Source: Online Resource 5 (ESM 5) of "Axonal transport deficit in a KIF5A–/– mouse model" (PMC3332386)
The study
The authors culture primary motor and sensory neurons from KIF5A+/+, KIF5A+/– and KIF5A–/– mouse embryos (E12.5) and compare survival, process outgrowth and, in motor neurons, mitochondrial movement. KIF5A mutations cause a hereditary spastic paraplegia (SPG10).

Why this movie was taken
It is one of three movies (Online Resources 4-6) of mitochondria in living motor neurons from lumbar spinal cord, stained after 4 days in culture. The file has no descriptive caption; the genotype is not stated. If the three follow the paper's usual order, this would be KIF5A+/–, but that is a guess. Single greyscale panel; bright signal is MitoTracker (Red and Green FM were used; which is shown is not stated). Widefield fluorescence at 37°C, 5 % CO2. Methods give one image every 15 s, with tracking over 30 min; no clock is printed, and how movie frames map to real time is unsure. Scale bar 10 µm.

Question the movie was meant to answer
How do mitochondria move along motor neuron axons, in which directions and how fast, and does this depend on KIF5A genotype?

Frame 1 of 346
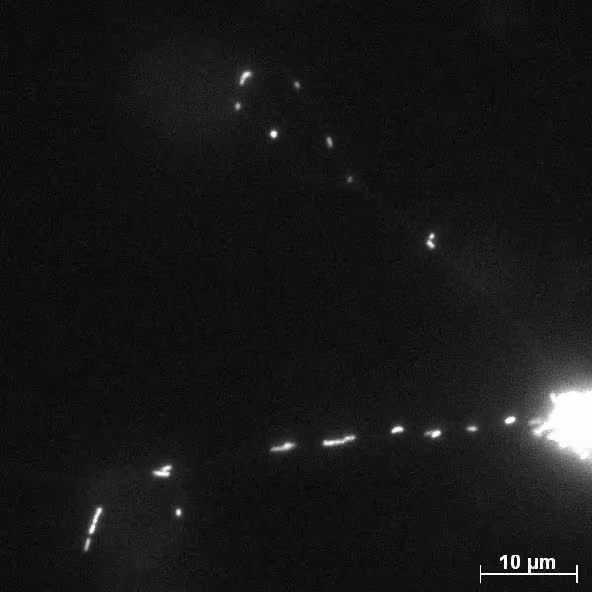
A motor neuron from embryonic spinal cord has packed most of its mitochondria into the cell body, which saturates the image, and has distributed a sparse set along its processes. One process carries a well-spaced file of mitochondria away from the soma. A second, fainter one appears to run obliquely from the same cell, though its link to the soma is not resolved. The mitochondria range from dots of about 1 µm or less to rods of 3-4 µm. Near the soma, short ones sit roughly 4 µm apart; farther out they are longer and less regularly spaced, and they diverge where the process probably bends, branches or spreads.

From other work, axonal microtubules point plus-end outward, so kinesin-1 (KIF5A, B or C), coupled through TRAK and Miro, carries mitochondria toward the tip, while dynein returns them. Many stay docked, supplying ATP and buffering calcium locally. The movie tests how losing KIF5A alters this traffic, including whether KIF5B and KIF5C can compensate.

Mitochondria have clearly reached tens of micrometres from the soma, so outward delivery worked during the preceding days. A single frame cannot separate moving from docked organelles, nor reveal genotype, and MitoTracker alone does not establish which process is the axon.

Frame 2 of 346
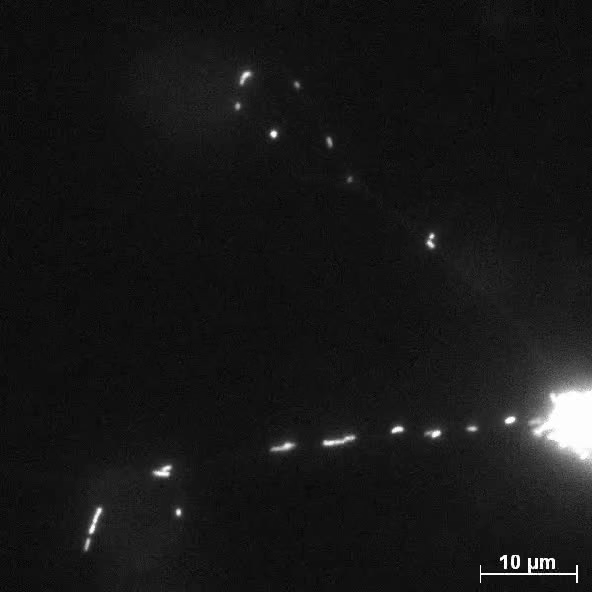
No mitochondrion moves, changes shape, divides or fuses over this step: the file along the process leaving the soma and the sparser oblique set keep their positions and outlines.

This cannot be read as docking. Even the fine background grain repeats, so these two frames are most likely the same exposure shown twice. If 15 s really had passed, a mitochondrion travelling at the 0.3-1 µm/s reported for axons in other work would have shifted about 4-15 µm, an obvious jump at this scale. Stillness would then mean that these organelles were paused or anchored, for example by syntaphilin, but the movie has not shown that yet. Neither motor activity nor an effect of KIF5A can be judged from this pair.

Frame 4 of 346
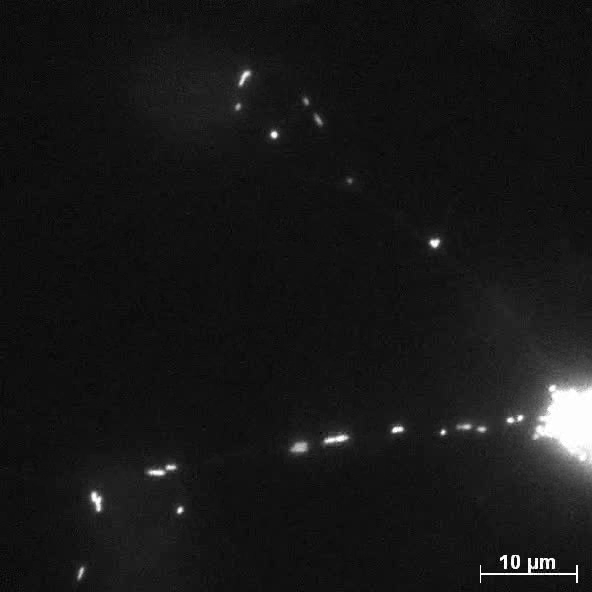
Outward and inward motors are both moving mitochondria here, within the same processes. Along the oblique process, a short rod advances outward about 2.5 µm while a dot comes the other way about 2 µm, so the two converge. In the process leaving the soma, the outermost rod comes apart: its distal segment runs about 3 µm outward in one step, then stops, while its longer inner segment moves about 2 µm the opposite way and folds into a compact, bent shape. A paired organelle midway shifts 1-2 µm somaward, first one element, then the other. Several others hold their places, probably docked.

Outward runs fit kinesin-1, inward runs dynein, assuming plus-end-out microtubules. Apparent "rods" coming apart were probably overlapping or end-to-end mitochondria, each with its own motors, though fission is possible. Near the soma, individual identities are ambiguous.

Successive frames now show new exposures. The 3 µm step would average about 0.2 µm/s if they are 15 s apart, but the real interval is unsure. Genotype remains undeterminable.

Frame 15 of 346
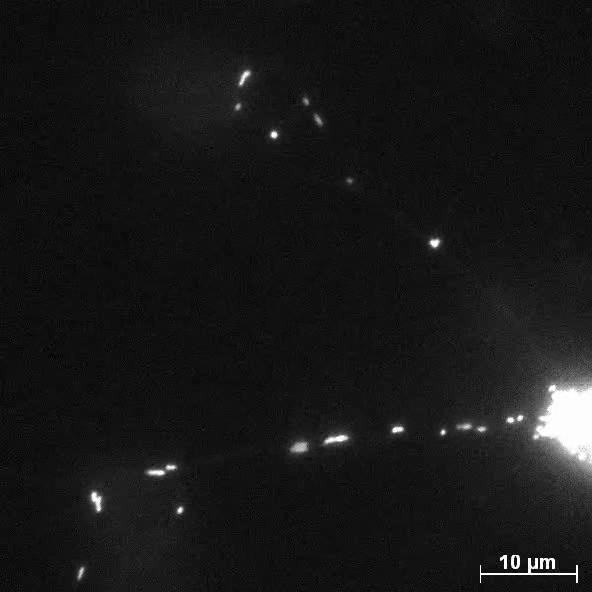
No mitochondrion moves, divides or fuses over this interval. The pairs that had just shifted, the dots and rods in the oblique process and the file leaving the soma all keep their positions and outlines, with only slight background variation.

This is not biological arrest. Kinesin-driven and dynein-driven organelles in two processes would have to stop together and lose even the small jitter expected of tethered mitochondria. The companion movies of two other neurons stand still over exactly the same frames, so the file itself is holding one exposure. A global ATP loss or calcium rise need not be invoked, and these frames add no evidence for docking, syntaphilin anchoring or a KIF5A effect.

The opening exposures flash past in one or two frames while this one lasts twelve, so movie frames are not evenly spaced in time here and frame counts cannot give speeds. The earlier displacements and their directions still stand.

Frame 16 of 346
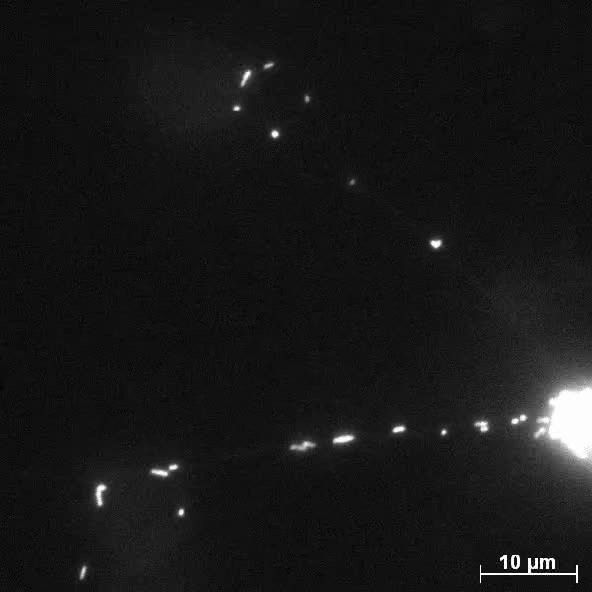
Kinesin-type outward transport and dynein-type inward transport resume as soon as the image changes. In the oblique process, the short rod that had begun moving outward leaves its place, and a similar rod appears about 7-8 µm farther out, past neighbours that stay put. If they are the same organelle, this is a sustained run, about 0.5 µm/s if these exposures are 15 s apart, or 0.3 µm/s if they are 25 s apart.

In the process leaving the soma, one mitochondrion moves about 1.5-2 µm somaward and comes to lie beside its neighbour, while a longer rod shifts 0.5-0.8 µm inward. This overlap need not mean fusion. The outermost bent mitochondrion changes shape without clear net travel. Two elongated mitochondria now stand out at the soma margin, but glare hides whether they are leaving.

Most others hold position apart from a slight common drift, now better evidence for pausing or docking. One such run cannot indicate KIF5A status; KIF5B or KIF5C could drive it.

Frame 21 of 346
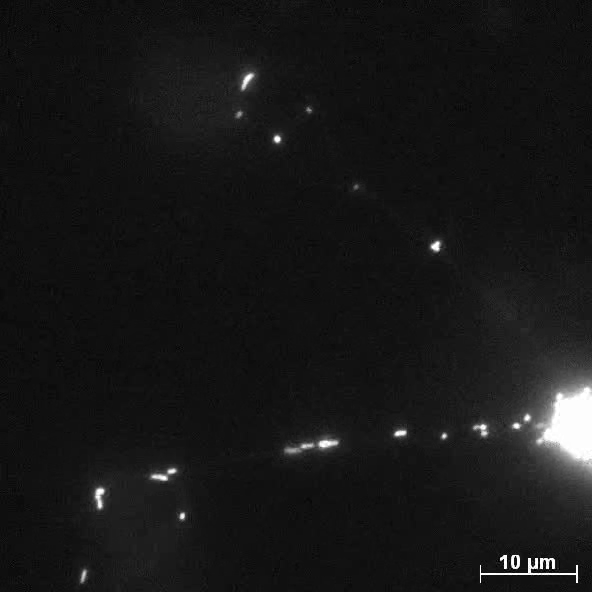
Transport advances again only at the last image change, with outward motion dominating midway along the process leaving the soma. The long rod that had just edged inward reverses and travels about 1.5-2 µm outward, correcting for common drift. It now lies almost end to end with the neighbouring pair, whose outer member also slips outward by under 1 µm. A reversal suggests that this mitochondrion carries both kinesin and dynein, with the balance shifting between them, though passive pulling along the process is possible.

The small rod that had apparently run outward in the oblique process is gone from its new site. It may have joined or overlapped the larger rod nearby, now more curved, or moved on or out of focus. The outermost bent mitochondrion now looks beaded, with a narrow waist; this could be early fission or two overlapping organelles. Near the soma, the two members of a close pair separate slightly, while most other mitochondria merely share the drift.

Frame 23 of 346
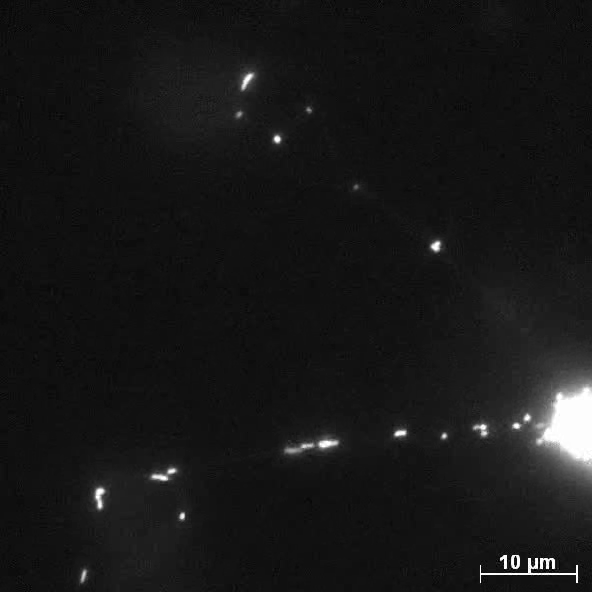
No mitochondrion moves, divides or fuses over these two steps. The long rod that had just reversed outward stays nearly end to end with its neighbouring pair, the outermost bent mitochondrion keeps its narrow waist, and the small group next to the soma and the dots of the oblique process hold both position and outline.

As in the earlier still stretch, every organelle in both processes is motionless at once, without even the jitter expected of tethered mitochondria, so this is most likely the same exposure held on screen rather than a pause in kinesin or dynein activity. It therefore cannot show whether the reversed rod has docked beside the pair, whether the waist is an early fission site or two overlapping organelles, or where the missing small rod went. Nothing here bears on KIF5A.

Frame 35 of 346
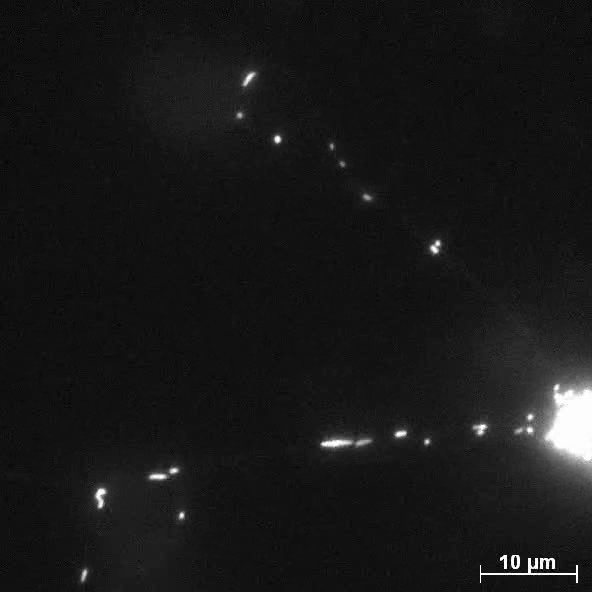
Dynein-type inward transport now outweighs outward runs midway along the process leaving the soma, though motors of both polarities still work there. The long rod and its two neighbours first overlap, leaving a small element on the somaward side. Then the whole group shifts about 3.5 µm toward the soma while the next mitochondrion stays put, so common drift cannot explain it. The overlap suggests separate organelles passing on neighbouring microtubules, though fusion is possible. A dot nearer the soma runs the other way, about 1.8 µm outward, and a faint mitochondrion seems to move out from the soma margin past two others.

The oblique process probably carries its missing rod around a looped ending. A short rod appears against the somaward side of the bright dot, runs about 2 µm on, and at the last change one of similar shape and brightness lies about 9 µm farther, where the ending joins the process. If this is the rod that had run outward on the other limb, it returned without turning round, so the sense of travel does not name the motor here; a piece leaving the bright dot is the alternative. On the other limb, one dot moves about 3 µm somaward and another about 2.5 µm outward. The compact cluster resolves into distinct spots, through separation or fission. Genotype stays open.

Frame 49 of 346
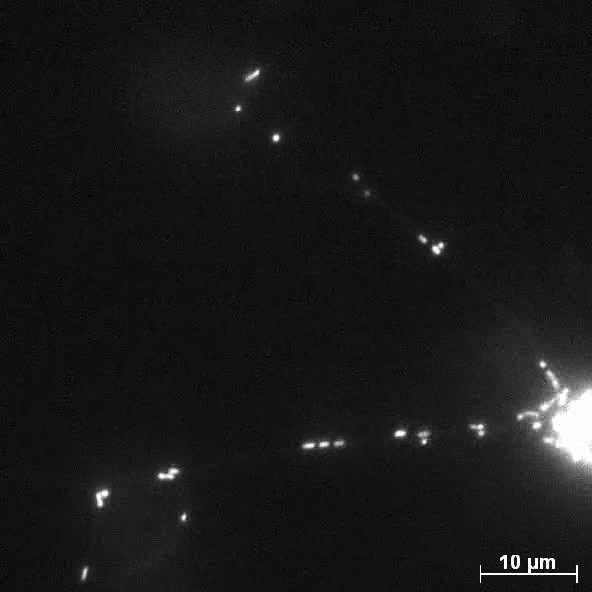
The soma is sending mitochondria to its margin, and inward transport dominates farther out. First one dot, then a beaded chain emerges where the oblique process points, while others gather at the base of the main process. This strengthens the oblique process's link to this cell. Kinesin-driven export is likely, though a slight focus change could unmask mitochondria already there.

In the oblique process, the rod that had apparently come round the looped ending runs about 7 µm somaward in one image change, then stays beside the compact cluster. Its trip out, round and back would be the longest here, and on this last stretch dynein is likely if microtubules are plus-end-out. The two dots behind it follow by about 4 µm each, advancing at different steps, as expected of separately driven organelles.

In the main process, the long rod resolves into three short mitochondria whose outer end lies about 2 µm farther out. Another element apparently leaves this group inward, appearing beyond the next mitochondrion and then beside the dot nearer the soma. Fission or separation of end-to-end organelles would explain this; the multiple beads weaken the case for earlier fusion. Genotype remains undeterminable.

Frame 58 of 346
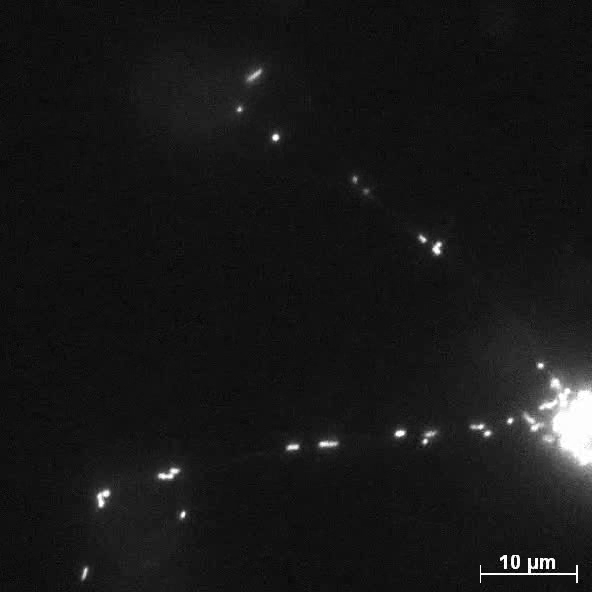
Kinesin-type outward transport now leads in the main process, all within a single image change, with the same exposure apparently held before and after. The outermost of the three short mitochondria advances about 1.7 µm, while the two behind it close up into one rod-like profile. This independent departure confirms separate organelles at that end; the new rod could be fusion, but end-to-end contact is more likely given how often such "rods" have come apart here.

At the base of this process, a dot now lies about 1 µm beyond the former tip of a curved mitochondrion. It may have been pinched off by fission and carried outward, or a separate organelle may have left its end. Just farther out, two small mitochondria shift about 0.6-0.7 µm somaward while their immediate partners stay put, which suggests dynein-driven steps rather than drift.

The chain at the base of the oblique process shortens to a compact spot, leaving its leading dot nearly in place, so the export I suggested has not continued here. Distal mitochondria barely move.

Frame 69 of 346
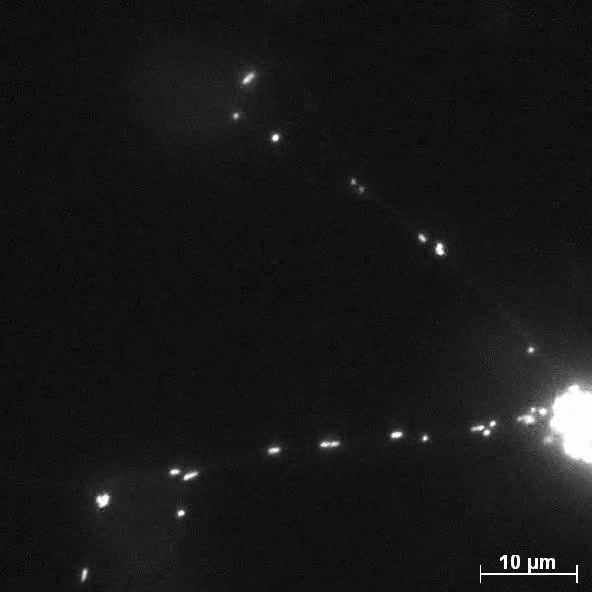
Both motor polarities keep working, but the soma pulls its earlier export back: at the first image change, the leading dot and chain at the base of the oblique process withdraw to the soma margin. A fainter dot then appears about 6 µm out and shifts about 1 µm back somaward at the last change. It probably came from the soma, since the outer mitochondria are all still present.

In the main process, the dot I thought might have been pinched off moves outward in two steps, totalling nearly 2 µm, and stops beside the next pair. The outermost of the three short mitochondria covers a similar distance in successive steps, as expected of kinesin-driven transport, while the rod behind it shows two segments again, favouring end-to-end contact over fusion.

Farther out, a long-stationary pair separates: one rod jumps somaward past its partner, then slips back slightly. Its partner also needs no anchor to explain stillness; some organelles I called docked may only have been paused. Genotype remains open.

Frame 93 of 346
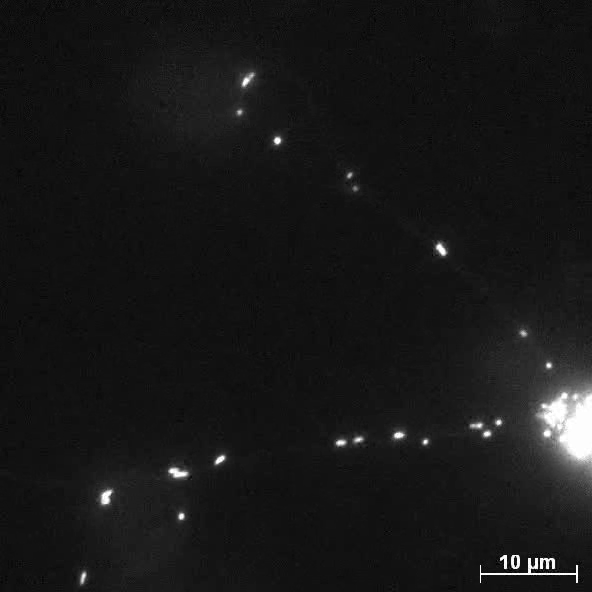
Dynein-type transport resumes strongly in the oblique process, where the small mitochondrion that had paused beside the compact cluster closes on it. A similar one then appears about 5-6 µm past it on the soma side, covers another 6 µm, and stops about 4 µm short of the dot near the soma. This is most simply the same organelle restarting, though a cluster member could have left in its place. Its long wait was therefore probably a pause rather than stable anchoring.

The main process carries outward traffic at the same time: a short rod runs about 5-6 µm in two jumps, as expected of a kinesin, and stops near a distal pair whose inner rod draws alongside its partner. The two-segment rod behind it comes apart late, its halves shifting about 1 and 2 µm somaward, favouring contact over fusion, although late fission is possible.

At the soma, mitochondria resolve into separate spots while those at the base of the main process appear to draw back. A focus change could contribute. Bidirectional runs persist, but genotype stays open.

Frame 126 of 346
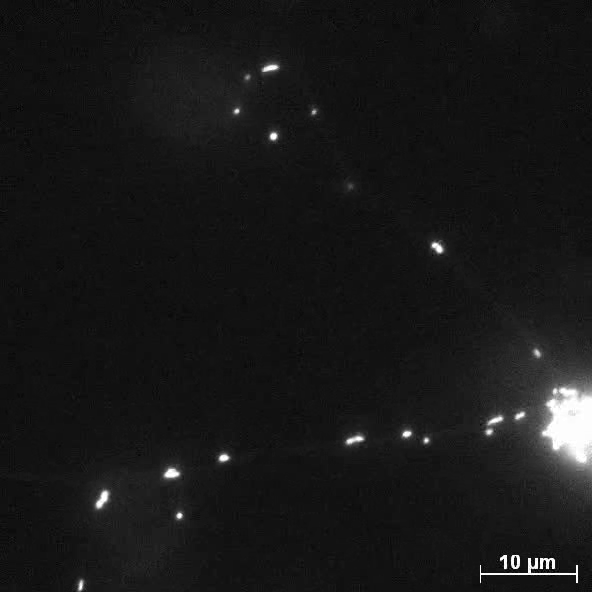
The soma now exports mitochondria into the main process while taking them back from the oblique one. Two small mitochondria emerge at the base of the main process, pause, then advance as one short rod about 2-3 µm beyond the soma margin, as expected of kinesin-driven export. Focus shifts at the soma could help reveal them, but not this later advance. Just ahead, another rod moves somaward and meets a dot end to end.

In the oblique process, the dot nearest the soma merges into its margin, and the one behind creeps about 2.5 µm inward in small steps, much slower than its earlier run. Farther out, one of a pair runs about 7 µm outward along one limb of the looped ending, mostly in one jump, then slips back about 1 µm, while its partner stays at the loop's base. At the far end of the loop, a rod slides about 2 µm along it and leaves a faint dot behind, which could be fission or uncovering. Mitochondria thus use the limbs and the far end of the loop, consistent with a continuous track. Genotype remains open.

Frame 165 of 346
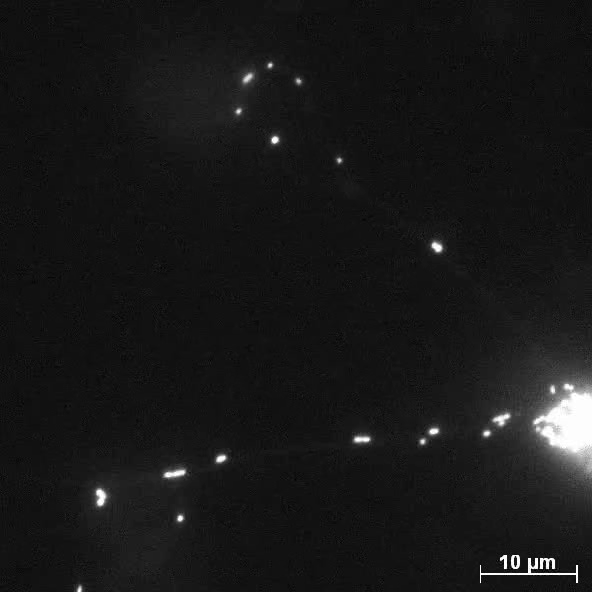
The soma now takes back the remaining proximal mitochondrion of the oblique process: it shifts slightly inward, then vanishes at the margin, as expected of dynein-type return. In the main process, the exported pair repeatedly separates and closes up, advances about 1.5 µm and meets the rod ahead.

Farther out, two mitochondria on laterally offset tracks draw level, part, then pass: the brighter one jumps about 2 µm somaward while its partner stays. This supports passing without fusion. The distal overlapping pair also slides apart into a longer, segmented profile.

On the looped ending, the rod moves back about 2.5 µm onto the faint dot's position. At the same change, the dot that had run outward apparently jumps nearly 6 µm on to where the rod had been, then backs up about 2.5 µm, while a smaller dot separates from the rod's end and follows by about 1.5 µm, through parting or fission. Some growth cones hold looped microtubules; a similar loop here would make "outward" an uncertain label. At the last change, the long-paused dot at the loop's base starts about 2 µm outward, so transport restarts there while the compact cluster stays put. Genotype stays open.

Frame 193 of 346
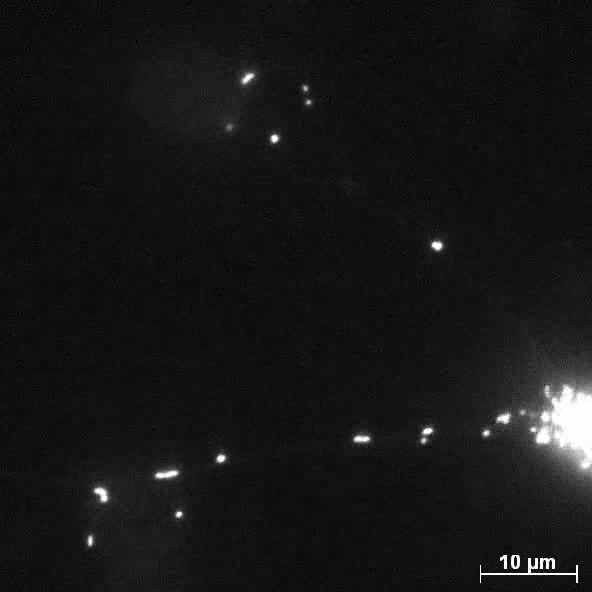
Long-range transport now works mainly at the far ends of both processes, while the soma loosens its crowd of mitochondria. In the oblique process, the small mitochondrion that had just left the loop's base runs outward another 2 µm, pauses, then covers nearly 4 µm more, as expected of a kinesin-driven organelle. A dot on the looped ending later backs up about 2 µm and settles close to it without merging. Another dot slides onto the end of the rod there, which could be contact or fusion. At the last change, the long-still dot on the opposite limb shifts almost 2 µm off the loop, so it too is not firmly anchored.

In the main process, a short rod near the edge of view apparently jumps about 5 µm toward the outermost bent mitochondrion, stopping about 5 µm short of it. If the process bends that way, this is dynein-type return, and my docking label for the distal rods was too strong. The long segmented profile nearby creeps less than 1 µm outward.

Next to the soma, a faint dot ahead of the margin brightens a little, slips back and stalls. More mitochondria resolve behind it, through dispersal or focus change, so export is only probable. Genotype stays open.

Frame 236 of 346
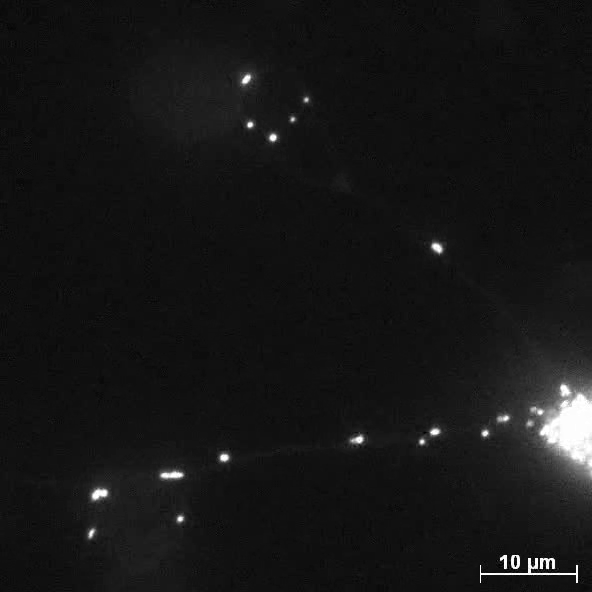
Dynein-type return now prevails at the base of the main process, so the probable export in my last note has stalled. After the exported group lengthens, a small mitochondrion separates from its inner end and steps about 1 µm back toward the soma, perhaps 2 µm in all, leaving two partners in place, though crowded neighbours make its identity uncertain. Farther out, the side-by-side pair slides apart: the brighter member creeps about 0.75 µm somaward, mostly late, while its partner backs slightly outward, favouring contact over fusion.

In the oblique process's looped ending, two dots close up, stay together, then part again; one leaves the limb and runs about 2.4 µm across the inside of the loop toward the bright stationary dot, probably along a thin cross-link. The dot that had strayed off the opposite limb returns to it, then moves about 2 µm along it toward the bright dot. Its old place is empty, so neither a new organelle nor fission is needed to explain it.

The compact cluster only reorients, consistent with anchoring or a long pause. A faint strand now links it to the soma, supporting the oblique process's origin from this cell. Genotype stays open.

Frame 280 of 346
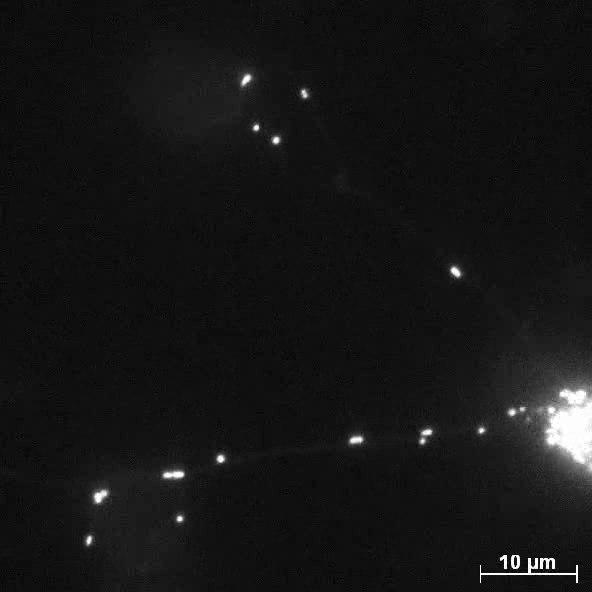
Dynein-type return now dominates near the soma in both processes. In the oblique process, the compact cluster starts inward with a slight shift, makes most of its move in one later jump and totals about 3 µm toward the soma. It was a long-paused load, then, not a stably anchored one. Its parts travel together, so they may be one mitochondrion or several held closely.

At the base of the main process, the exported pair comes apart; the inner member probably retreats first, then the outer steps about 1.8 µm somaward while the dot ahead stays nearly still. Farther out, the brighter side-by-side mitochondrion reverses about 0.8 µm outward in small steps, back level with its partner, suggesting it carries both motor types.

On the looped ending, the dot that had crossed toward the bright stationary one returns to its limb, slips past its companion on the somaward side, then rejoins it; their two-lobed profile favours contact over fusion. Genotype stays open.

